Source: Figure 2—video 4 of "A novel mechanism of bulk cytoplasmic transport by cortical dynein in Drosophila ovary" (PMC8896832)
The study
The authors ask how material passes from nurse cells to the oocyte, their sister cell, through cytoplasmic bridges called ring canals, and what the motor dynein and microtubules do in this. They image live egg chambers dissected from adult females.

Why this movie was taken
It is one of several recordings of microtubules, each with a different label. Here Jupiter, an endogenous microtubule-associated protein, carries GFP (protein trap line; shown in grey) and marks microtubules. F-Tractin-tdTomato, an actin probe (magenta), marks the ring canal between a nurse cell and the oocyte. No knockdown is mentioned. Live ovary samples were filmed by spinning disk confocal. The file opens with a typed title card; its last frame is a close view with a gap in a vertical magenta line and a clock reading 300 sec. The frames seen do not label which side is nurse cell or oocyte. The caption gives no egg chamber stage or frame interval. Scale bar 50 µm; it may not apply to the close view.

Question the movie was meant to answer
How do microtubules behave over time inside nurse cells and in the ring canal joining a nurse cell to the oocyte?

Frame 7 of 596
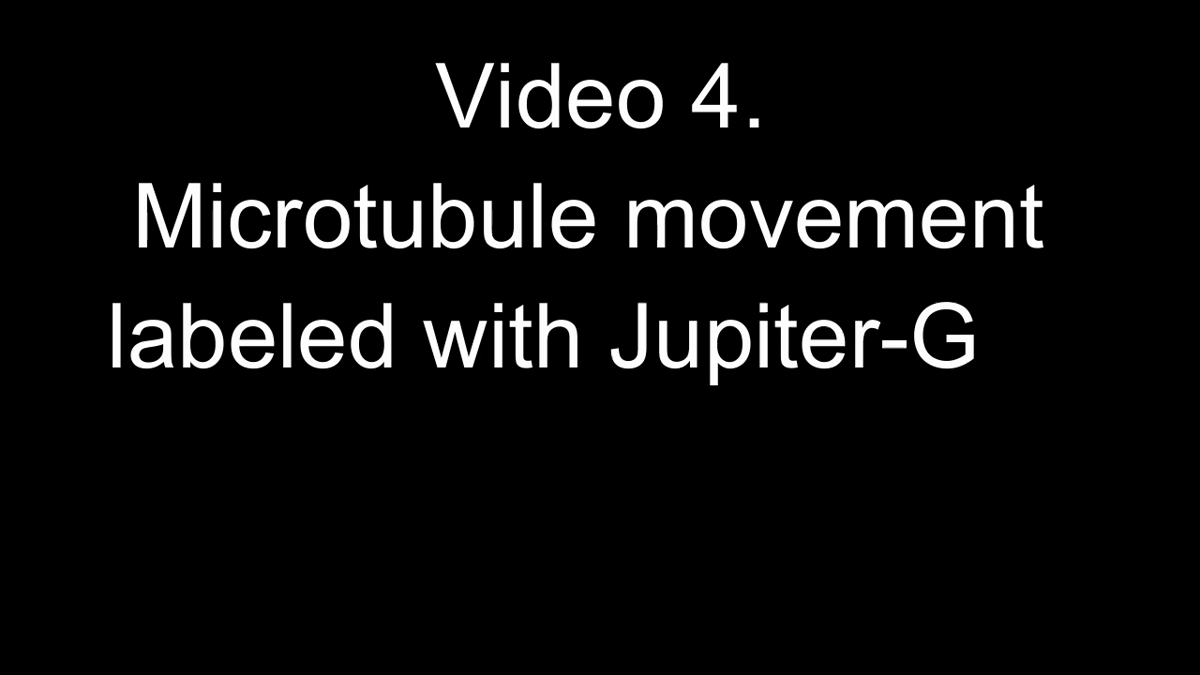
The Drosophila egg chamber is a germline cyst of sixteen sister cells, fifteen nurse cells and one oocyte, wrapped in follicle cells. Incomplete divisions leave the sisters joined by ring canals, bridges lined with actin. The polyploid nurse cells make RNA, proteins and organelles, while the largely transcriptionally quiet oocyte depends on what reaches it through these canals.

In other work, dynein, which walks toward microtubule minus ends, is needed for this supply. In the usual picture it carries cargo along microtubules that act as fixed tracks. Microtubules can also move themselves: motors anchored at the cortex or on other structures can slide whole filaments, and moving filaments or cargo could drag cytoplasm along. Growth and shrinkage at filament ends would change the network without transporting it.

Here Jupiter-GFP, bound along microtubules, should report where the polymer lies and whether it shifts, and F-Tractin-tdTomato should mark the actin of the canal between a nurse cell and the oocyte. Because Jupiter decorates the whole network, telling sliding from growth will require following recognisable filaments or bundles.

The frame holds only the partly typed title, "Microtubule movement", so no cells are visible and their state cannot yet be judged.

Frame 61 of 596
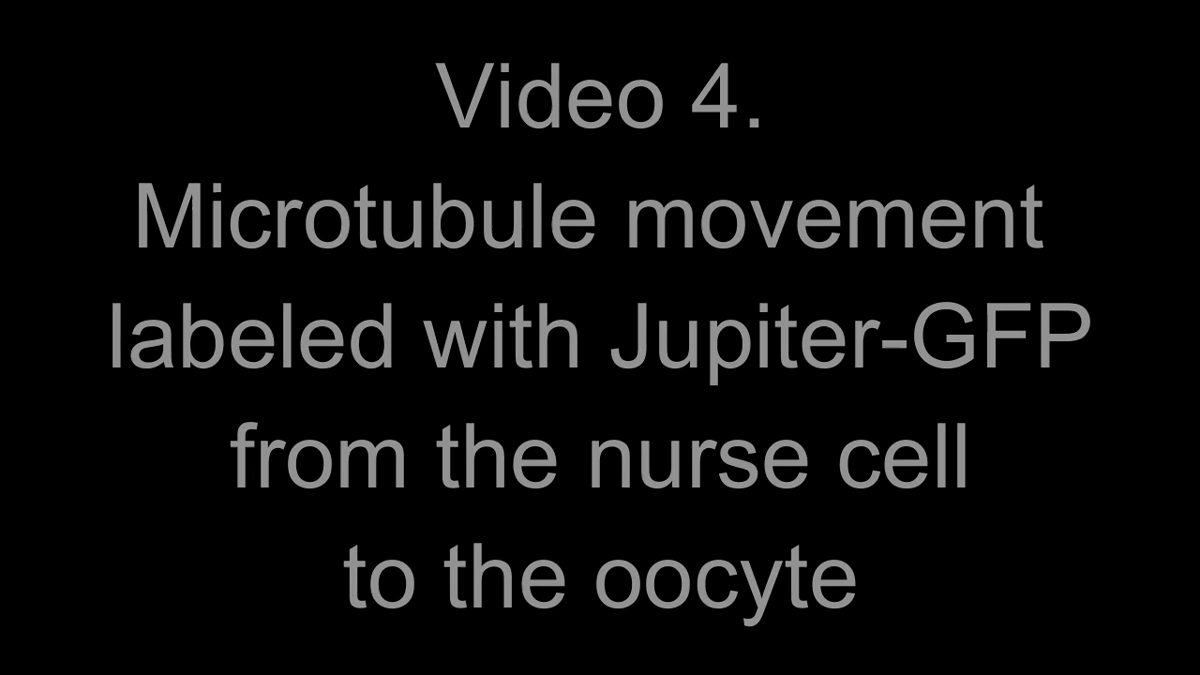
The egg chamber is still out of view, so nothing can yet be said about its microtubules. The completed title, now fading, says that microtubules move "from the nurse cell to the oocyte". This is the authors' reading, and the cells still have to show it.

If it is right, the canal passes the polymer itself as well as cargo riding on it. Jupiter-GFP-decorated filaments should then keep their shape while crossing the gap in the F-Tractin-labelled actin, mostly in one direction. Two other processes could look similar. Plus ends growing through the canal would lengthen filaments without shifting their existing parts, and pressure-driven cytoplasmic flow would sweep filaments along passively with everything around them. Jupiter alone may not separate active sliding from being carried, because it reports the filament and not the force on it.

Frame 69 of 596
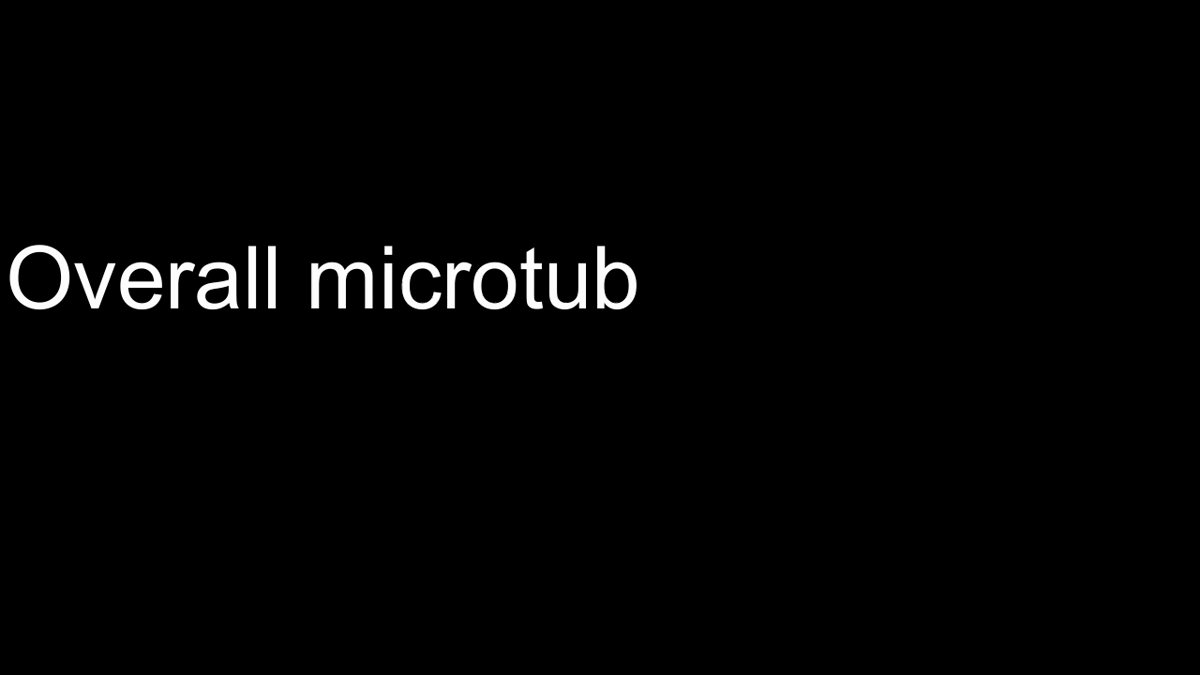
The egg chamber's cells have still not appeared, so nothing about the microtubules has been tested over this interval. A second card, typed only as far as "Overall microtub", probably introduces a wide view of the microtubule network before the closer view of the ring canal.

The wide view matters because motion within the nurse cells can help explain motion at the canal. If motors slide filaments throughout a nurse cell, Jupiter-GFP-labelled bundles should shift and bend deep in its cytoplasm, with neighbours moving differently. If pressure-driven flow dominates, nearby filaments should drift together, with the flow converging on the canal. Drift of the whole dissected chamber would instead carry the F-Tractin-labelled canal along with the microtubules, so the canal can serve as a local reference.

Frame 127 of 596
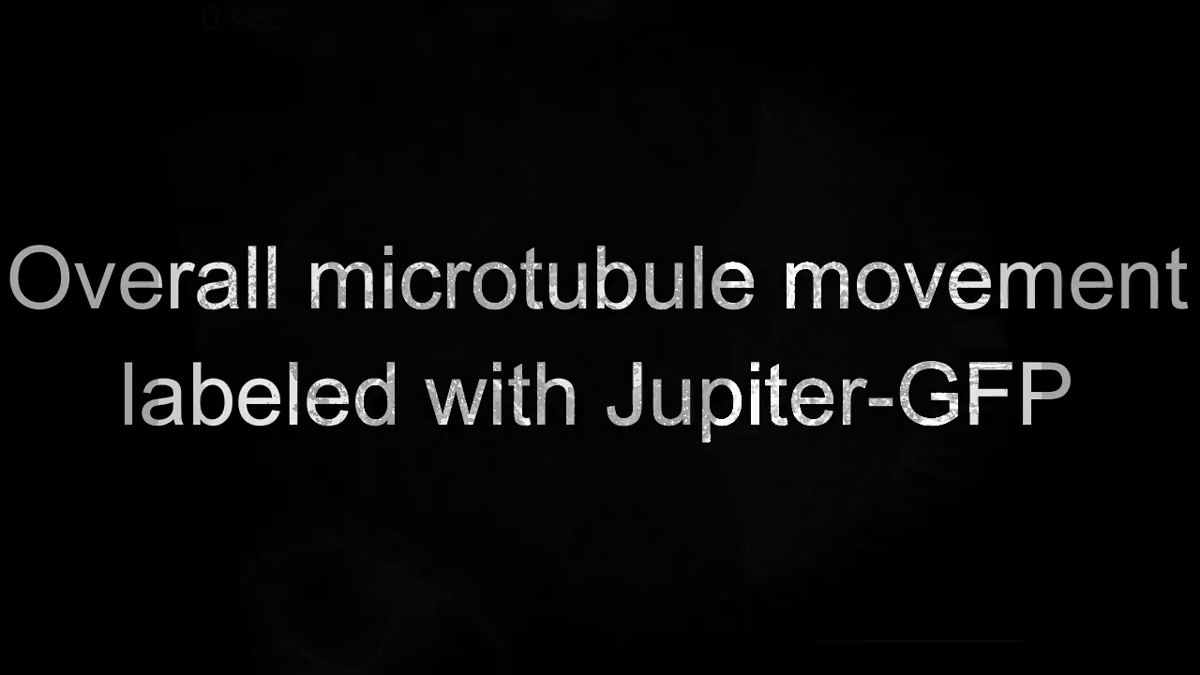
The egg chamber is only now fading in beneath the completed card, which confirms that a wide view of Jupiter-GFP comes first. Its clock appears to read 0 sec, so no biological time has passed and no microtubule movement can be judged yet.

The faint outline suggests a chamber already divided into unequal territories. A boundary crosses it, and the compartment beyond ends in a rounded margin with short stripes pointing outward. That compartment is probably the oocyte at the posterior, capped by columnar follicle cells. In other epithelia, columnar cells align their microtubules from apex to base, which would explain the stripes, since a protein-trap Jupiter can label follicle cells as well as the germline. If so, the nurse cells lie on the other side of the boundary, and transport toward the oocyte should run across it. This orientation needs checking once the cells are fully visible.

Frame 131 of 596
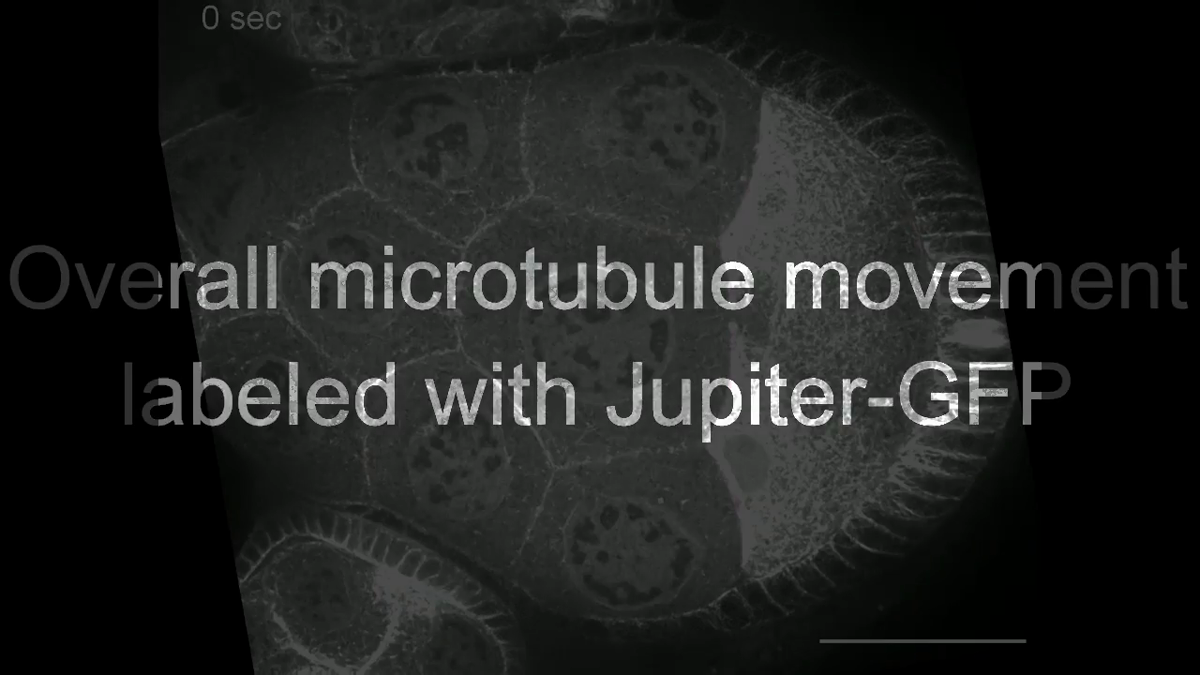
The egg chamber is organised for supply, and its orientation is now clear: large nurse cells with big nuclei, as expected of polyploid cells, meet a single posterior oocyte capped by columnar follicle cells. This supports the earlier reading. The oocyte's size and its tall follicular cap suggest roughly stage 9 to 10A, when nurse cells are still feeding it steadily, before the final bulk dumping of their cytoplasm.

Jupiter-GFP gives a denser, mesh-like signal in the oocyte than in the nurse-cell interiors, and the oocyte appears brighter toward the nurse cells than toward its posterior centre. That fits the anterior-to-posterior microtubule gradient known from other work. Local assembly, delivery from nurse cells or more Jupiter per filament could each produce the difference. Nurse-cell borders are also bright, probably from cortical microtubules, where anchored motors could act.

The clock still reads 0 sec, so the emerging detail is the title fade, not movement.

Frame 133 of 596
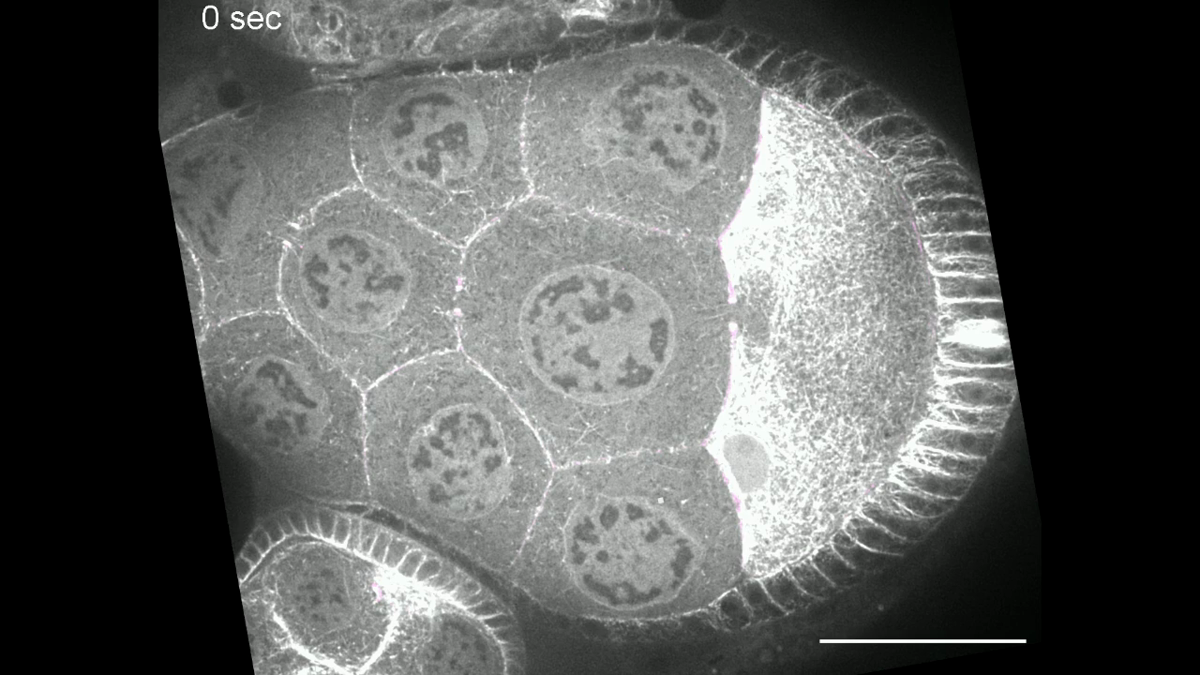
The central nurse cell has an open route into the oocyte. Their shared boundary is interrupted by a gap whose edges carry F-Tractin, as expected of a ring canal cut in cross-section. Fine Jupiter-labelled strands appear near its nurse-cell mouth, so microtubules are placed where they could enter. Just inside the oocyte lies a pocket with less Jupiter than its surroundings, probably nurse-cell cytoplasm or organelles that have come through and not yet mixed with the dense oocyte network. A local gap in that network could look the same.

The smooth, dim oval at the oocyte's anterior corner is probably the oocyte nucleus, which in other work is held there by microtubules after mid-oogenesis, agreeing with the stage estimate. The intensely labelled posterior follicle cells may be polar cells.

The clock remains at 0 sec, so this is the starting arrangement, and neither movement nor its direction is shown yet.

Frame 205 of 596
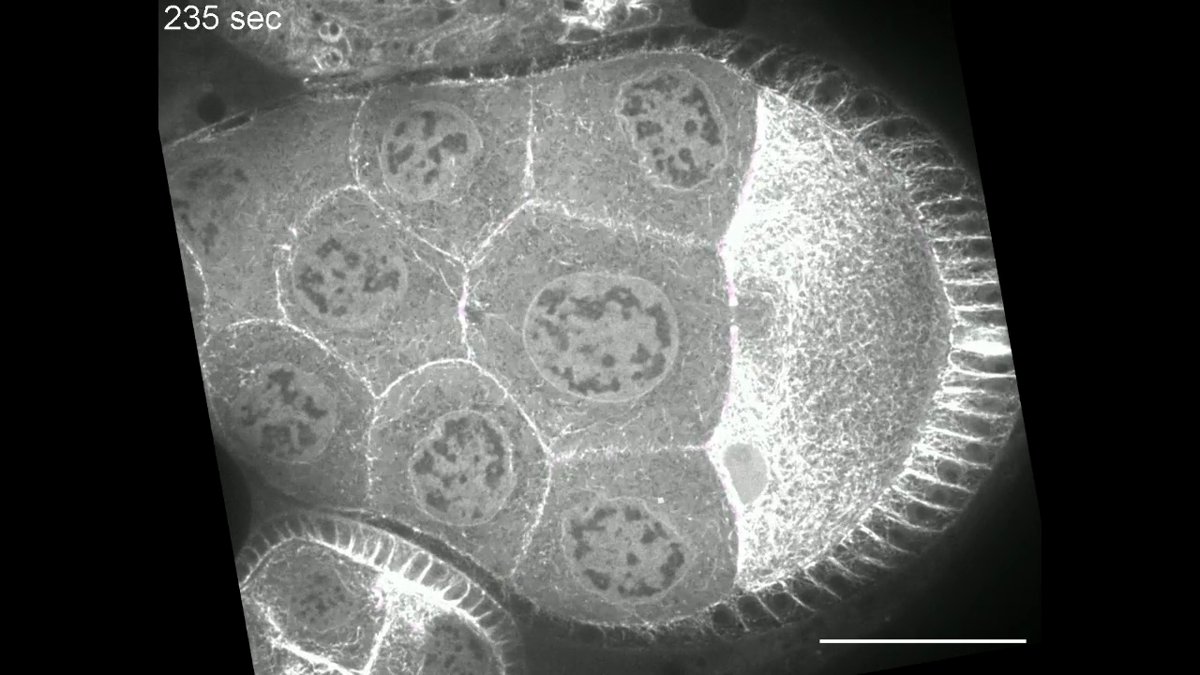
Microtubules at the oocyte's doorstep are moving into the oocyte, while the canal itself stays put and open. From 0 to 235 sec the Jupiter-labelled texture in the middle of the canal mouth travels toward the oocyte at about 95 nm/s, and that in the pocket just inside moves deeper at about 65 nm/s. Nurse-cell cytoplasm around the nucleus shows little net motion (about 20 nm/s or less), so drift of the whole chamber cannot explain the stream. Strands still visible at the mouth by 85 sec are sparse near 200 sec, so they are mobile rather than fixed tracks, although some may leave the focal plane.

Motor-driven sliding and flow that carries filaments would both give this direction; growth at tips alone would not shift the whole texture. The Jupiter-poor pocket persists with strands curving round it, which favours nurse-cell cytoplasm being continually brought in over a static gap.

Chromatin patterns also change in several nurse cells, and the nucleus of the nurse cell opposite the oocyte nucleus becomes compact; rotation, cytoplasmic forces or focus drift could do this.

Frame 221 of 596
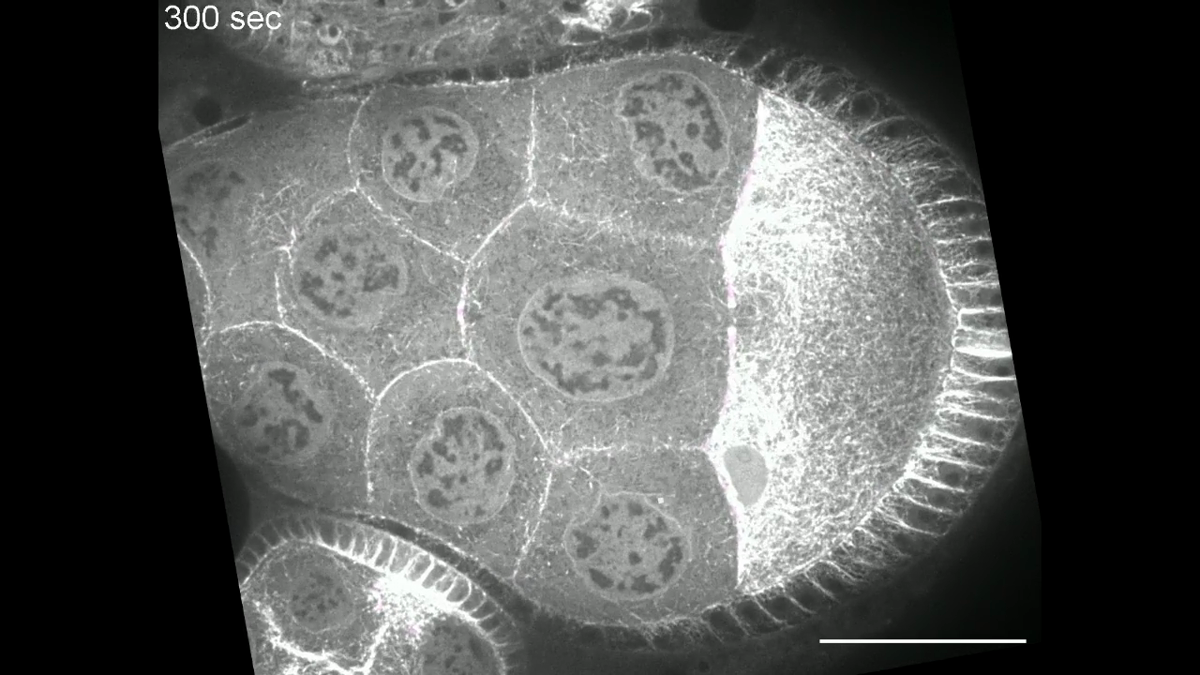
The inward stream continues but slows, and the oocyte's network starts to reclaim the Jupiter-poor pocket behind the ring canal. Between 235 and 300 sec microtubule texture at the canal mouth moves toward the oocyte at about 60 nm/s and in the pocket at about 30 nm/s, roughly half to two-thirds of the earlier rates. The pocket is large and well defined until about 250 sec, then fine strands appear across it and it is smaller and less distinct by 300 sec. Incoming cytoplasm that is later mixed into the dense oocyte network would fit, with weaker inflow letting the network close in, but that link is a guess.

On the nurse-cell side strands reappear at the mouth, one slanting toward its edge between 250 and 270 sec.

The F-Tractin-edged gap, oocyte nucleus and follicle cells hold their places in the plane to within about half a micrometre. The posterior follicle-cell signal shrinks, however, so a slight focus change may add to the pocket's apparent filling.

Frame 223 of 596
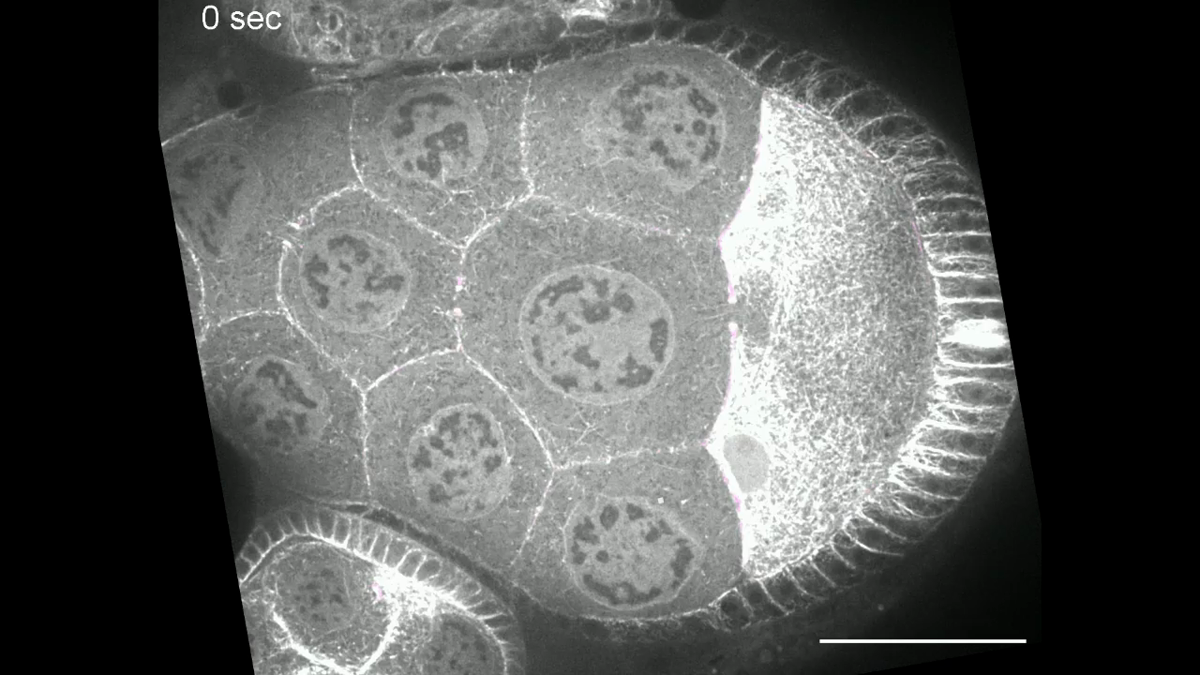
The egg chamber has not changed abruptly: the clock returns from 300 to 0 sec, so the recording is replaying and the pocket's return is not a biological reversal. The jump does set the start of the five minutes beside the end. At the start, fine Jupiter-labelled strands converge on the canal mouth and a Jupiter-poor pocket lies behind it; by the end, strands slant toward one canal edge and oocyte microtubules cross much of the pocket. The canal thus stays open while the microtubules around it are rearranged, mainly by movement toward the oocyte and probably by mixing, though turnover remains possible.

The comparison also exposes a small focal shift: the intense posterior follicle-cell signal shrinks to about half its area, and the clear F-Tractin-edged gap between the central nurse cell and its anterior neighbour is lost by 300 sec. This probably contributes to the altered chromatin patterns and perhaps to the pocket's apparent filling.

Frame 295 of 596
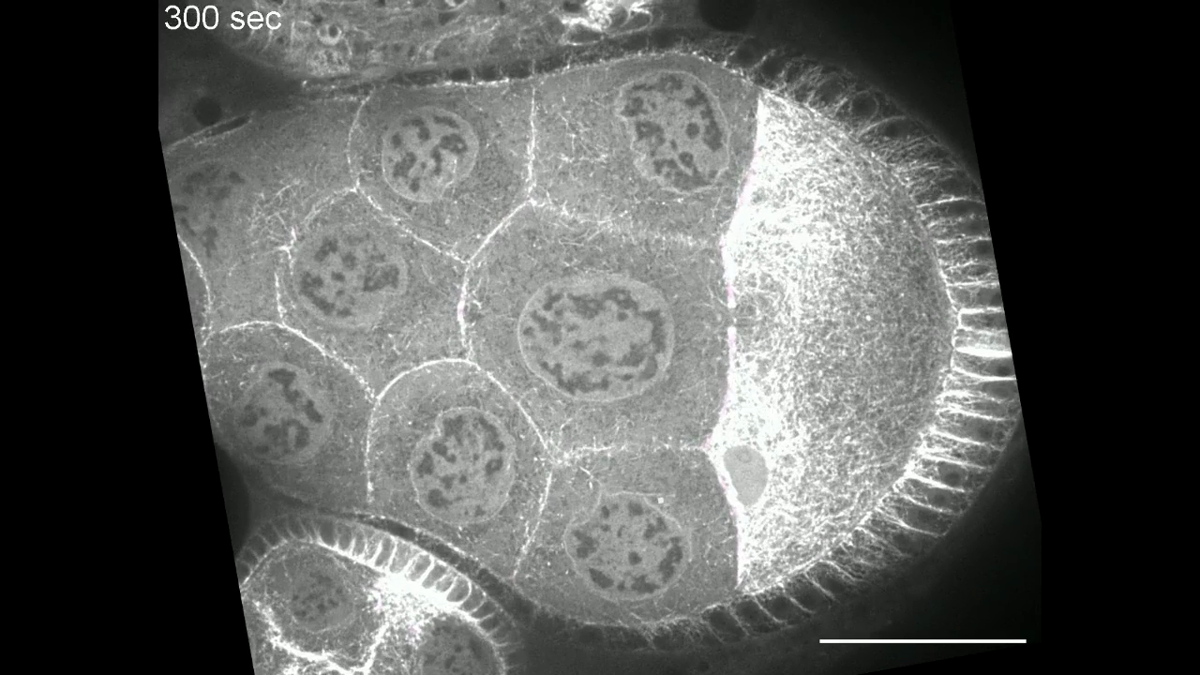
The replay shows the same five minutes, so it adds time points rather than an independent repeat, and it shows filaments converging on the canal and passing inward. Sparse strands at 0 sec give way to conspicuous Jupiter-labelled bundles at 50 and 100 sec, which arc in from both sides toward the F-Tractin-edged opening. They become sparse toward 200 sec, and new strands slant in by 250 to 300 sec. In a single optical section this rise and fall may reflect bundles swinging in and out of the plane rather than bouts of supply.

The movement itself is steadier than the visibility of bundles: texture in the middle of the mouth moves toward the oocyte in every part of the recording, at about 120 nm/s in the first 100 sec, 100 in the next and 55 in the last. Curvature of the bundles fits filaments drawn or pushed into a narrow passage.

The pocket stays distinct through 250 sec and is partly crossed by strands by 300 sec, when focus has shifted slightly. Within the oocyte, the nucleus changes from oval to tapered, through forces from its surroundings or a changed section.

